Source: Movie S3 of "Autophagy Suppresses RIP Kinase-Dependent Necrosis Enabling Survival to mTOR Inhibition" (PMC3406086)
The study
The authors treat human renal cell carcinoma lines with drugs that inhibit mTOR, a kinase that promotes growth and restrains autophagy, alone or together with chloroquine (CQ), which blocks lysosomal degradation of autophagy products. They compare how the cells respond.

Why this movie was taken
It is one of 16 movies covering two lines (RCC4 and A498), each with or without the tumour suppressor VHL, and each untreated, with CQ, with the mTOR inhibitor CCI-779 (temsirolimus), or with both. This one shows RCC4 cells re-expressing VHL, in 40 µM CCI-779 alone. It is a single field of cultured cells in transmitted light (it looks like phase contrast), with no fluorescent marker. Images were taken every 10 min for 30 h on an inverted microscope; the 180 frames fit this. Whether the first frame is the moment of drug addition is not stated. No scale is given. The text at the top appears to be stage coordinates, not a clock.

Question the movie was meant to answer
How do the number, shape and survival of VHL-expressing RCC4 cells change, if at all, over 30 h in CCI-779 alone?

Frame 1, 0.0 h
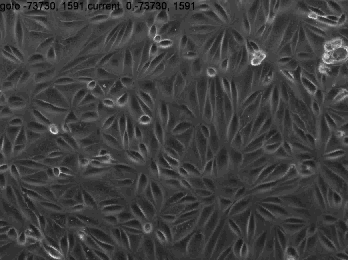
These RCC4 kidney carcinoma cells form an almost continuous adherent layer, each one flattened on the dish and pulling on its neighbours through its cytoskeleton. The restored VHL protein normally marks HIF-α for destruction when oxygen is available, removing the hypoxia programme that VHL-null cells run constantly. In fed cells, mTORC1 drives protein synthesis and growth and holds autophagy back. CCI-779, bound to FKBP12, inhibits mTORC1; at 40 µM, far above the doses that suffice for this, related work shows additional FKBP12-independent inhibition of mTOR. With no chloroquine, lysosomes should still be able to digest what autophagy delivers, so the test is whether cells slow, adapt or die. Autophagy itself cannot be seen without a marker.

At this point most cells are well spread and attached: spindle-shaped or polygonal bodies lie close together, many in fans converging on common points, which suggests shared tension or crowding. A few isolated round, refractile cells have reduced their contact with the dish, either for mitosis or because they are dying; one frame cannot separate these. The bright, lobed clumps toward one side look like piled-up, vacuolated or dying cells. Since the time of drug addition is unknown, they cannot be blamed on CCI-779.

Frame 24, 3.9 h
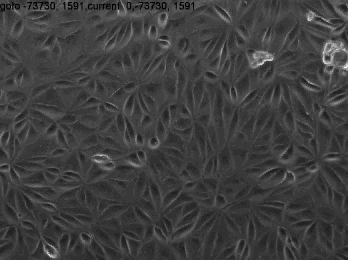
The layer is holding together and, if anything, settling more firmly onto the dish. Several cells that began round and refractile have spread again: one near the centre loses its bright rim by about 2.3 h and is flat and dark by 2.8 h, and another to its left stays rounded until about 2.7 h, then elongates by 3.2 h. Re-spreading requires working actin and integrin adhesions, so these cells were not dying, the alternative left open earlier. I see no clear daughter pairs, and more than 2 h spent round is long for an ordinary mitosis, so recovery from handling or recent medium change is a reasonable guess.

Neighbours meanwhile slide and reorient within their fans, so motility persists. The smaller lobed clump stretches into an angular shape, either by its own spreading or because attached neighbours pull it. A few cells are still rounded, but there is no wave of detachment. mTOR inhibition may already be slowing protein synthesis and releasing autophagy, but neither would necessarily alter cell shape this early.

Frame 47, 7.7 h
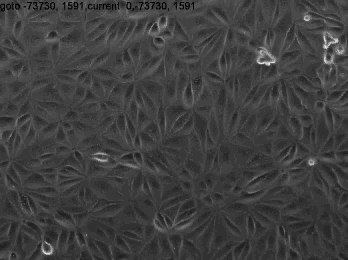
Most of the layer is still attached and flattening, while a few already compromised cells collapse. The round cell left of centre loses its bright rim and merges into the layer by about 5.7 h, another recovery without visible daughters. The large lobed clump loses its ring shape from about 5.2 h and breaks into smaller refractile pieces. The smaller clump contracts into a compact, brighter mass, so its earlier stretching was not lasting recovery. A cell at the hub of a right-hand fan shrinks to a small bright sphere by 7.0 h, too small for a typical mitotic cell, so it is probably dying.

A few spread cells now contain dark and bright granules, clearest above centre and at lower left. These could be enlarged lysosomes, autophagic vacuoles or lipid droplets; phase contrast cannot distinguish them. Increased autophagy under mTOR inhibition would fit, but so would general drug stress. Losses remain scattered, with no layer-wide death.

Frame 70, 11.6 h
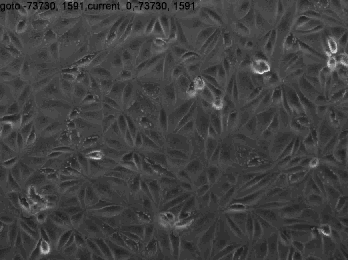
The cells are shifting from scattered losses to widespread internal stress. Coarse dark and bright granules, confined to a few cells earlier, appear in more cells from about 8.4 h and by 11.6 h mark many, especially in the left half. Several, such as the broad cell right of centre, become more granular while still flat, so internal reorganisation can precede loss of adhesion.

The granular cell above centre suggests a sequence: its granules sharpen, then its body retracts into a refractile, lobed mass by 10.9-11.6 h, probably as its adhesions fail. Expanded autophagic or lysosomal compartments under mTOR inhibition would fit, as would vacuolation or blebbing from drug toxicity. The ragged clumps that appear suddenly right of centre at 9.7 h and at lower left by 11.6 h could include detached cells that drifted in.

The small sphere at the right-hand hub dims and broadens from 9.7 h; this could be re-spreading or membrane rupture, so its death is less certain than I suggested. Most of the layer remains attached.

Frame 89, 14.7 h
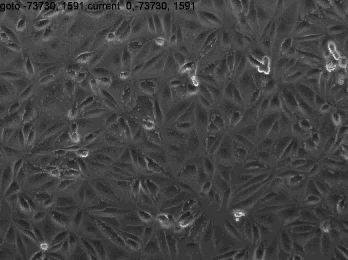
Individual cells now pass from stress into probable death, while most of the layer holds on. The clearest case, below and right of centre, stays spindle-shaped until 13.1 h, is round by 13.7 h and breaks into small lobes by 14.7 h. Collapse within half an hour followed by fragmentation suggests apoptosis-like contraction and blebbing more than mitosis, though phase contrast cannot establish the pathway. The rounded cell at lower left also blebs and then shrinks to a small remnant.

The granular cell near centre retracts its body into a refractile cluster from about 13 h while a broad flat margin remains, so adhesion is failing gradually. Granules in the broad cell right of centre become hard to find by 14.7 h, so granularity need not lead directly to death.

One lobed body sweeps leftward over the layer between 12.1 and 13.1 h, and the lower-left clump slides down and out of the field by about 12.2 h. This supports the earlier suggestion of detached, drifting cells, so such clumps are poor counts of local death.

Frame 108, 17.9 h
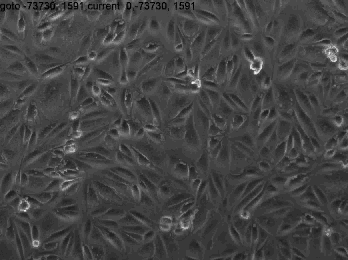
The population keeps repairing and rearranging itself, so stress is still not committing most cells to death. The granular cell near centre is the best example: its granules become hard to find by about 16 h, its refractile cluster smooths into a rimmed oval and then flattens between about 16.7 and 17.5 h, and spread cells occupy the site by 17.9 h. That weakens my reading of failing adhesion, although neighbours may have covered its place. If those granules were autophagic or lysosomal compartments, working lysosomes could have cleared them, but this is a guess. The rimmed cell above it also flattens by 17.9 h.

The lobed cell below and right of centre becomes one compact round body by 15.3 h and stays attached, so calling it apoptosis-like fragmentation was premature; transient blebbing or a shrunken remnant both fit. Toward the upper left, a spindle-shaped cell rounds up by 15.8 h, loses its bright rim by about 16.4 h and stays a small dark-centred body without visible daughters. Other cells still round up, including one at lower left between 17.4 and 17.9 h, too recent to assign to mitosis or death. At right, cells elongate into a new fan, showing that traction and motility persist. I see no unambiguous division.

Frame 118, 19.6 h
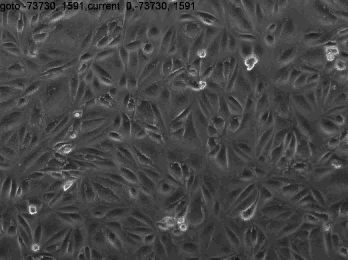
The cells are still handling stress one by one, with a few collapsing while the layer stays attached. Above the central hub, a flat, granular spindle-shaped cell contracts where it lies between 18.2 and 18.6 h and becomes a small, lumpy refractile body. Its brightening starts along the outline of the spread cell, which favours local contraction over a drifting fragment. The bright strand between it and the hub was there before it rounded, so it is more likely the margin of a neighbouring cell than a retraction fibre.

The cell at lower left that rounded near 17.9 h remains a single small sphere at 19.6 h. Nearly 2 h without daughters makes collapse more likely than ordinary mitosis, though a mitotic delay is possible. Left of the lower bright pair, a large round cell loses its smooth outline, while its neighbour resolves into two small spheres; I read this as blebbing, not division.

Below and right of centre, the compact round body gives way to a broad teardrop-shaped cell by 19.1 h. If that cell re-spread, it was not dying, but a neighbour may have slid over or engulfed it.

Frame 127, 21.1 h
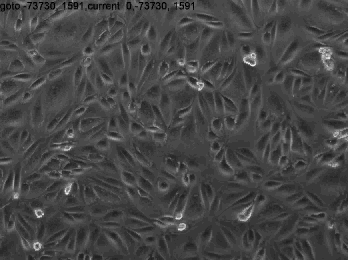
The layer still lets individual cells recover while others stay rounded or collapse. Below centre, the large cell that had lost its smooth outline flattens by about 20.8 h, leaving elongated cells at its site. Re-spreading would make its blebbing a reversible contraction, though neighbours may have covered it. The paired spheres beside it stay refractile and move slightly apart without flattening. Daughter cells usually spread sooner, so this still argues against a completed division.

The small body above the hub slides sideways after 19.8 h, away from the strand below it, which stays in place. It is therefore only loosely held, and moving neighbours may be carrying a remnant. The lower-left sphere has now stayed round for over 3 h, making death or prolonged mitotic arrest more likely than ordinary mitosis.

A lumpy mass appears at the right edge by 20.1 h and may have drifted in, so it is not clear evidence of local death. Surrounding fans remain attached and keep reshaping, with no layer-wide detachment.

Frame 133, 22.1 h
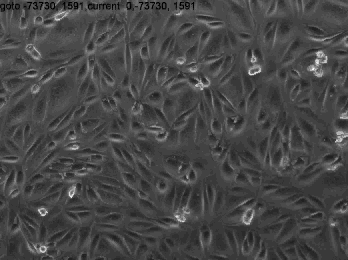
The layer is still holding while already compromised cells contract or break up. Below centre, the paired spheres draw together from about 21.5 h and form one lobed, refractile cluster by 21.8 h. Daughters would be expected to flatten and separate, so blebbing or fragmentation of dying cells now fits best. The teardrop-shaped cell to their right pulls in its tail and becomes a compact, bright-rimmed body, so the recovery I suggested at 19.1 h, if it was the same cell, did not last. Actomyosin contraction as adhesions weaken would explain this.

The two lower-left spheres stay round, one now for more than 4 h, further weakening ordinary mitosis. At far left, a smaller bright body fades by about 21.8 h and spindle-shaped cells occupy its site, through re-spreading or cover by neighbours.

Right of centre, a cell shows a broad rim around dark and bright contents from about 21.6 h; it could be vacuolated, or be neighbouring cells overlapping. In the upper right, the clumps only rearrange their lobes, and their origin remains uncertain.

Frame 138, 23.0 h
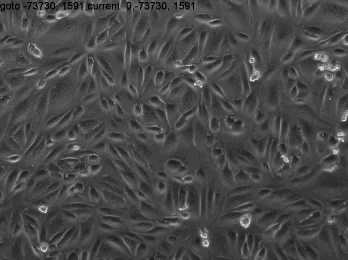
The layer now shows its best candidate for division while other cells keep recovering or collapsing, so CCI-779 may slow proliferation without fully stopping it. At the bottom, just right of centre, an oval attached cell gains a bright rim by 22.3 h, stays compact until 22.8 h, then becomes two similar small bodies by 23.0 h. Rounding for about 40 min and an abrupt split fit mitosis, but apoptotic fragmentation can look alike; re-spreading of both bodies would decide it.

At lower left, a bright contracted cell flattens by about 22.6 h, probably rebuilding its adhesions. In the right-hand fan, a granular cell condenses into a small refractile body by 22.5 h and stays that way, more likely death.

The rimmed cell right of centre keeps its dark contents, and a similar broad-rimmed form appears below centre by 22.6 h. Large vacuoles or one cell engulfing another could produce this; neither shows autophagy.

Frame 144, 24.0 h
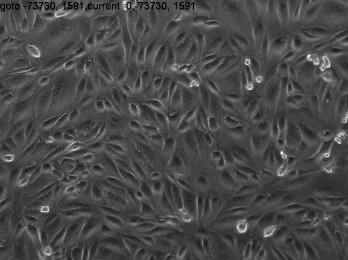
At least one cell has now very probably completed division, so CCI-779 at this dose has not stopped every cell from cycling. The two bodies at the bottom, just right of centre, move apart by 23.1 h. The upper one broadens into a dark-centred oval by 23.3 h, the lower one fades, and both merge into the layer by about 23.6 h. Prompt re-spreading is what daughters do as they rebuild adhesions after cytokinesis, and apoptotic fragments would have stayed refractile.

The smaller lobed clump toward the upper right, present since the first frame, shows that contrast: one sphere had already separated from it, and the rest resolves into two small spheres by 23.6 h. Neither of these flattens, so fragmentation of long-compromised cells fits better.

Below centre, the broad-rimmed form gives way to a spread, angular cell by 23.8 h, and the one right of centre narrows. That makes fixed vacuolation less likely than reversible swelling or overlapping cells. At lower right, a cell contracts from 23.3 h into an angular bright body, its fate open. A bright body appearing in the right-hand fan at 24.0 h could have rounded locally or drifted in.

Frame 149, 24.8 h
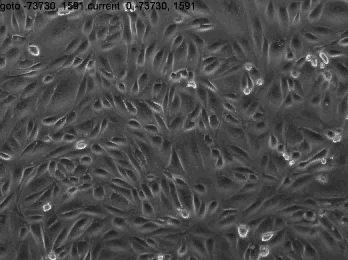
Contraction and recovery continue side by side, and several cells round up in this interval without the layer giving way. At lower right, below the two large bright cells, a cell that was flat pulls in from about 24.3 h, is compact by 24.5 h and slightly lobed by 24.8 h. Another rounds at the bottom edge by 24.5 h, and a bright elongated cell left of centre shortens into a small refractile body. Mitotic rounding and early death look alike this soon.

In the right-hand fan, the bright body seen at 24.0 h gives way by 24.3 h to small lobes beside older remnants. Condensation or fragmentation is likely, although a dark-centred cell that appears alongside leaves re-spreading possible.

The lumpy mass near the upper centre flattens by 24.5 h into dark-centred cells, probably rebuilding adhesions. Of the three spheres left by the old lobed clump, the two lower ones stay small and refractile, which supports fragmentation. The upper one dims and broadens from about 24.3 h; re-spreading or membrane failure could explain it.

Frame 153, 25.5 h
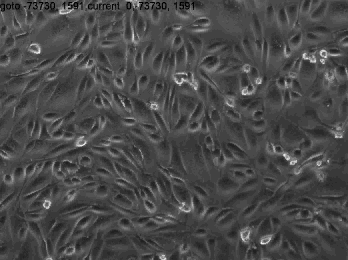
Adhesion is still being lost and regained cell by cell, but in this interval contraction is the more visible change. Two attached cells pull in where they sit: one just above the centre shortens from a bright spindle at 25.1 h to a compact, lumpy body by 25.3 h, and another to its right brightens from 25.0 h and is rounded by 25.5 h. Actomyosin tension exceeding weakened adhesion would explain this, but so would entry into mitosis.

Near the upper centre, the dark-centred cells draw back into a bright, arched mass by about 25.1 h, so the re-spreading I inferred at 24.5 h did not last. At the right edge, a dark-centred cell gives way to a ragged, granular mass by 25.5 h, probably blebbing or breaking up.

By contrast, the lower-right cell that was compact at 24.5 h becomes a broad, lobed, dimmer body and slips to the bottom edge of the field by about 25.1 h. Re-spreading, blebbing with membrane failure and drift are all possible, and no daughters are resolved. The surrounding layer stays attached.

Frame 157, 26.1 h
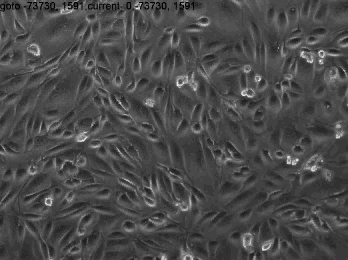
The cells are still split between reversible contraction and probable breakdown, and two contractions left open at 25.5 h now diverge. The rounded cell right of centre loses its bright rim by about 25.8 h and flat, streaked cells occupy its site, most simply by rebuilding its adhesions. The one just above centre stays contracted and turns dimmer and granular by 26.0 h; with no split into daughters, blebbing fits better than mitosis, though its death is unproven.

In the right-hand fan, a bright spindle-shaped cell loses its smooth outline by 25.8 h and becomes a shorter, frayed mass beside an older remnant, probably retracting as its cortex blebs. The ragged mass at the right edge condenses into stacked lobes, supporting breakup. Above it, a granular body broadens and dims, so swelling with membrane failure is possible, as is re-spreading.

New rounding appears at lower left and at the bottom edge, too recent to interpret. The layer remains attached.

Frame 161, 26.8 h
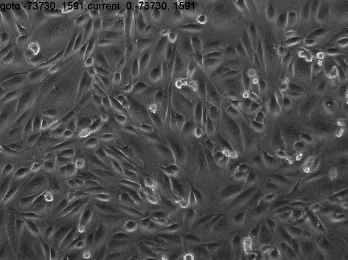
Contraction and recovery are still decided cell by cell, and two more attached cells now probably begin to break down. Right of and below the centre, a spread, granular cell draws in from about 26.3 h and becomes a short, bright, beaded mass by 26.8 h. In the lower-centre fan, another roughens into a lumpy body from 26.5 h. Cortical contraction and blebbing as adhesions weaken would explain both, though neither is proven dead.

At the top, a teardrop-shaped cell pulls in its tail and is round by 26.6 h, too recent to separate mitosis from collapse.

One of the two large bright cells at lower right flattens abruptly between 26.5 and 26.6 h, leaving dark-centred cells at its site. Re-spreading is simplest; division is possible, but daughters are not resolved.

Near the right edge, the granular body that had broadened is compact and bright again, which weakens my suggestion of membrane failure. The surrounding layer stays attached.

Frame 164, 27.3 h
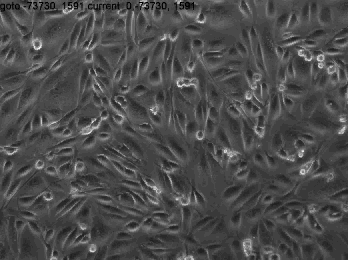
Some recent contractions loosen while others break up or spread to neighbours, so rounding still does not predict death in this layer. The teardrop-shaped cell at the top, round at 26.6 h, regains a pointed end by about 27.2 h with no daughters visible, but it keeps its bright rim, so this is at most partial relaxation. A rounded cell left of centre near the bottom relaxes into an oval, probably regaining adhesion. At lower left, the cell that has been a tight sphere since about 17.9 h dims into a wider, dark-centred ring by 27.0 h, either starting to recover or swelling as its membrane fails. The lumpy body in the lower-centre fan resolves into a short row of small bright beads by 27.2 h, which strengthens the breakdown reading.

Left of centre, beside the very broad flat cell, a row of contracted cells lengthens and brightens, as if tension or failing adhesion were passing between neighbours.

At the hub of the right-hand fan, a dark-bodied cell gains a thickening, bright lower rim from 27.0 h, probably as its trailing margin retracts. Just above, a small sphere loses its compact outline by 27.2 h; membrane failure, fragmentation or re-spreading could explain this. The surrounding layer remains attached.

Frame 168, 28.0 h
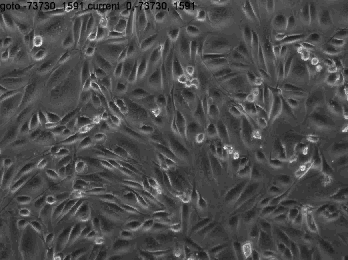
The layer is still losing and regaining adhesion cell by cell, but two damaged sites now look more clearly like breakdown. At the hub of the right-hand fan, the bright rim rounds up and by 27.7 h is a separate lumpy body, while the dark-centred cell beside it stays attached. That makes simple margin retraction, my reading at 27.3 h, less likely; a shed fragment or a dying neighbour pressed against it fits better. Right of centre, the beaded mass resolves into a chain of small spheres by 28.0 h, supporting fragmentation.

A small sphere at the fan's upper hub fades from about 27.8 h as attached cells converge there; re-spreading, membrane failure or cover by neighbours are all possible. At lower left, one of the round cells loses its bright rim by 28.0 h, probably re-spreading, while near the upper centre a tapered cell rounds beside the older cluster, its fate open.

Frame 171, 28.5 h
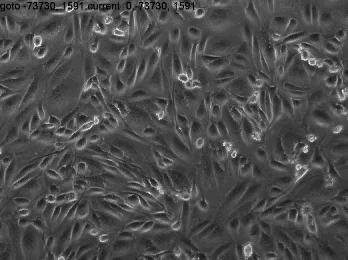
The layer is still contracting and re-spreading locally, and contraction is gathering in some neighbourhoods. Near the bottom, left of centre, a second small body appears by about 28.1 h beside a compact bright cell that was already there, and both remain side by side at 28.5 h. The first cell hardly changes size, so a neighbour pulling in fits better than one cell dividing into two.

Left of centre, the cells bordering the very broad flat cell draw closer into a bright, crowded row, probably through shared tension or weakening adhesion.

In the right-hand fan, a flattened bright cell at the apex draws in from about 28.2 h and is a short, lumpy body by 28.5 h, probably contracting and blebbing as it loses adhesion. Near the top left, another cell becomes compact by 28.2 h, its fate open. By contrast, a ringed cell just below the upper hub loses its rim by 28.3 h and elongated cells occupy its site, suggesting re-spreading or cover by neighbours.

The beaded chain right of centre barely changes, supporting dead remnants. A lumpy body shifts inward from the right edge, probably loosely attached. Most neighbours remain spread.

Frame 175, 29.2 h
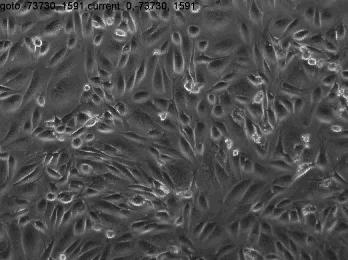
The cells are still resolving contraction in different ways, but left of centre it now involves a whole group. There, cells beside the very broad flat cell crowd into a ridge of bright-rimmed, overlapping bodies that is conspicuous by 29.2 h. Shared tension, local loss of adhesion or simple crowding against the flat neighbour could produce it; the frames do not say which, or whether these cells will die.

The round cell just right of centre loses its closed rim from about 28.8 h and is elongated by 29.2 h, most simply by rebuilding its adhesions. Nearby at the upper hub, one cell draws into a rimmed oval from 28.8 h and turns lumpy, while another below and left of it gathers into a round, granular body by 29.2 h. Cortical contraction or vacuolation would fit, and lysosomal or autophagic compartments cannot be told apart here.

The two small bodies near the bottom do not behave like daughters: the left one fades by about 29.0 h while the right one stays small and refractile. At the bottom right, a large bright cell abruptly broadens into a dim, granular form between 29.0 and 29.2 h, through re-spreading or membrane failure. The beaded remnants barely change, while most neighbours stay attached.

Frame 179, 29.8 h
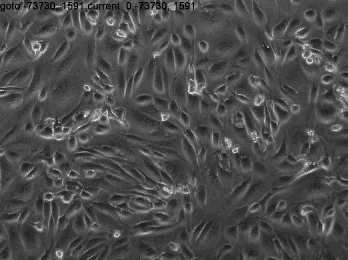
The layer ends the recording still attached and still reshaping, with some contractions reversing as others persist. At lower left, one ringed cell narrows into a flatter oval by 29.7 h, perhaps regaining adhesion, while a pair just below it stays ringed and the ridge of crowded, bright-rimmed cells beside the broad flat cell does not relax. The broadened granular cell at the bottom right gives way to flat cells, which favours re-spreading over the membrane failure I left open at 29.2 h, though neighbours may have covered it.

To the right of the fan below the upper hub, a tapered cell pulls in between 29.3 and 29.5 h and is a smooth sphere by 29.7 h, as in mitotic entry or early collapse; the movie ends too soon to tell. At that hub, one granular body becomes compact and smooth-rimmed, while the beaded remnants persist.

Over 30 h, this movie shows scattered probable deaths, frequent reversible rounding and one very probable division, without layer-wide death. Refractile bodies are now clearly more numerous than at the start, so local damage or contraction has built up late. Whether CCI-779 slows growth or raises autophagy needs the untreated and chloroquine comparisons.

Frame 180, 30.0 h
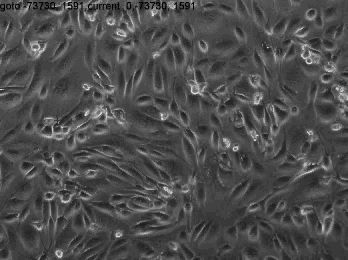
The layer changes little in these last minutes: most cells stay attached, and the elongated cells of the lower-centre fan only slide slightly along one another, so adhesion and traction still work at 30 h. The clearest change is just above the centre, where a tall, bright-rimmed cell pulls its upper part down into a compact, refractile body. Actomyosin contraction as its adhesions release would explain this, and the recording ends before it could re-spread, divide or break up.

At the hub right of centre, the granular body that had looked compact and smooth at 29.8 h is lumpy again, so that smoothing did not last; continued cortical blebbing is a reasonable guess. The sphere to its right remains round and undivided, still compatible with mitosis or early collapse. The beaded remnants persist without spreading, which continues to favour dead material. Nothing here changes the overall picture of scattered losses within a surviving layer.

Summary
RCC4+VHL cells form a nearly continuous layer, balancing adhesion to the dish against their own contractility. CCI-779 inhibits mTORC1 and is expected to slow protein synthesis and release autophagy, but neither is visible here. Early on (0-4 h), several round cells re-spread, so they were not dying. From about 8.4 h, coarse granules appeared in more cells and marked many by 11.6 h; comparable granules are not evident in the untreated movie at 10-11.5 h. In some cells they later became hard to find (by about 14.7 h right of centre, 16 h near the centre), so this state may be reversible. From 13 h, individual cells contracted, blebbed or probably fragmented, while others rounded and flattened again. One very probable division occurred near 23.0 h, with both bodies re-spreading by about 23.6 h. After 25 h contraction built up: compact refractile bodies rose from roughly 7-9 per frame at 2-12 h to 22-24 after 26.7 h, and cells left of centre crowded into a bright ridge by 29-30 h. Even so, neighbours kept moving, and the layer never detached.

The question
Largely answered for number and survival, from one field per condition. Cell number stayed level: an approximate automatic count of cell bodies remained within about 6% of its starting value, with one very probable division seen. In the untreated movie of the same line, which starts at a similar count, it rose by about a fifth, probably an underestimate because of crowding. That fits slowed proliferation, as reported for temsirolimus in other renal carcinoma lines, with G1 arrest and a marker of autophagy (PMC3551765). Few births balancing scattered losses would also hold the count level. Most cells survived and stayed spread to 30.0 h. By contrast, with chloroquine and CCI-779 together, most cells had rounded and separated by about 10 h. Shape changed in a minority: cells became granular, rounded, blebbed or shrank. Persistent beads right of centre (28.0-30.0 h) are probably dead, but several apparent deaths reversed, and drifting clumps confuse counts. Whether late contraction comes from mTOR inhibition or from a high dose's side effects is open, and the time of drug addition is unknown.

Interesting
First, rounding often reversed without visible daughters, for example in the cell just right of centre that elongates between 28.8 and 29.2 h. Transient contraction, or mitotic entry followed by slippage, could explain this. I am fairly confident of the reversals, less so of individual identities in a crowded layer. Imaging with H2B-GFP and a caspase reporter would separate mitosis, slippage and death.

Second, a few very broad, flat cells lie among the small spindles, notably at upper left at 17.9, 24.0 and 27.3 h, and the late ridge of contracted cells forms along the lower margin of one of them. They could be polyploid or senescent, or simply cells with room to spread, and the ridge could be crowding against them. I am confident of the size contrast and the ridge, not the cause. DNA content, p21 and β-galactosidase staining, compared with untreated cells, would test the first idea; traction maps would test the second.

Third, scattered fans at 0.0 h partly give way to a long, curved stream of aligned cells left of centre by 27.3-30.0 h. Untreated cells also align into long streams, and sooner, so this is probably ordinary contact guidance under shared tension and not a drug effect. Orientation and flow analysis across conditions, with myosin inhibition, would test this.

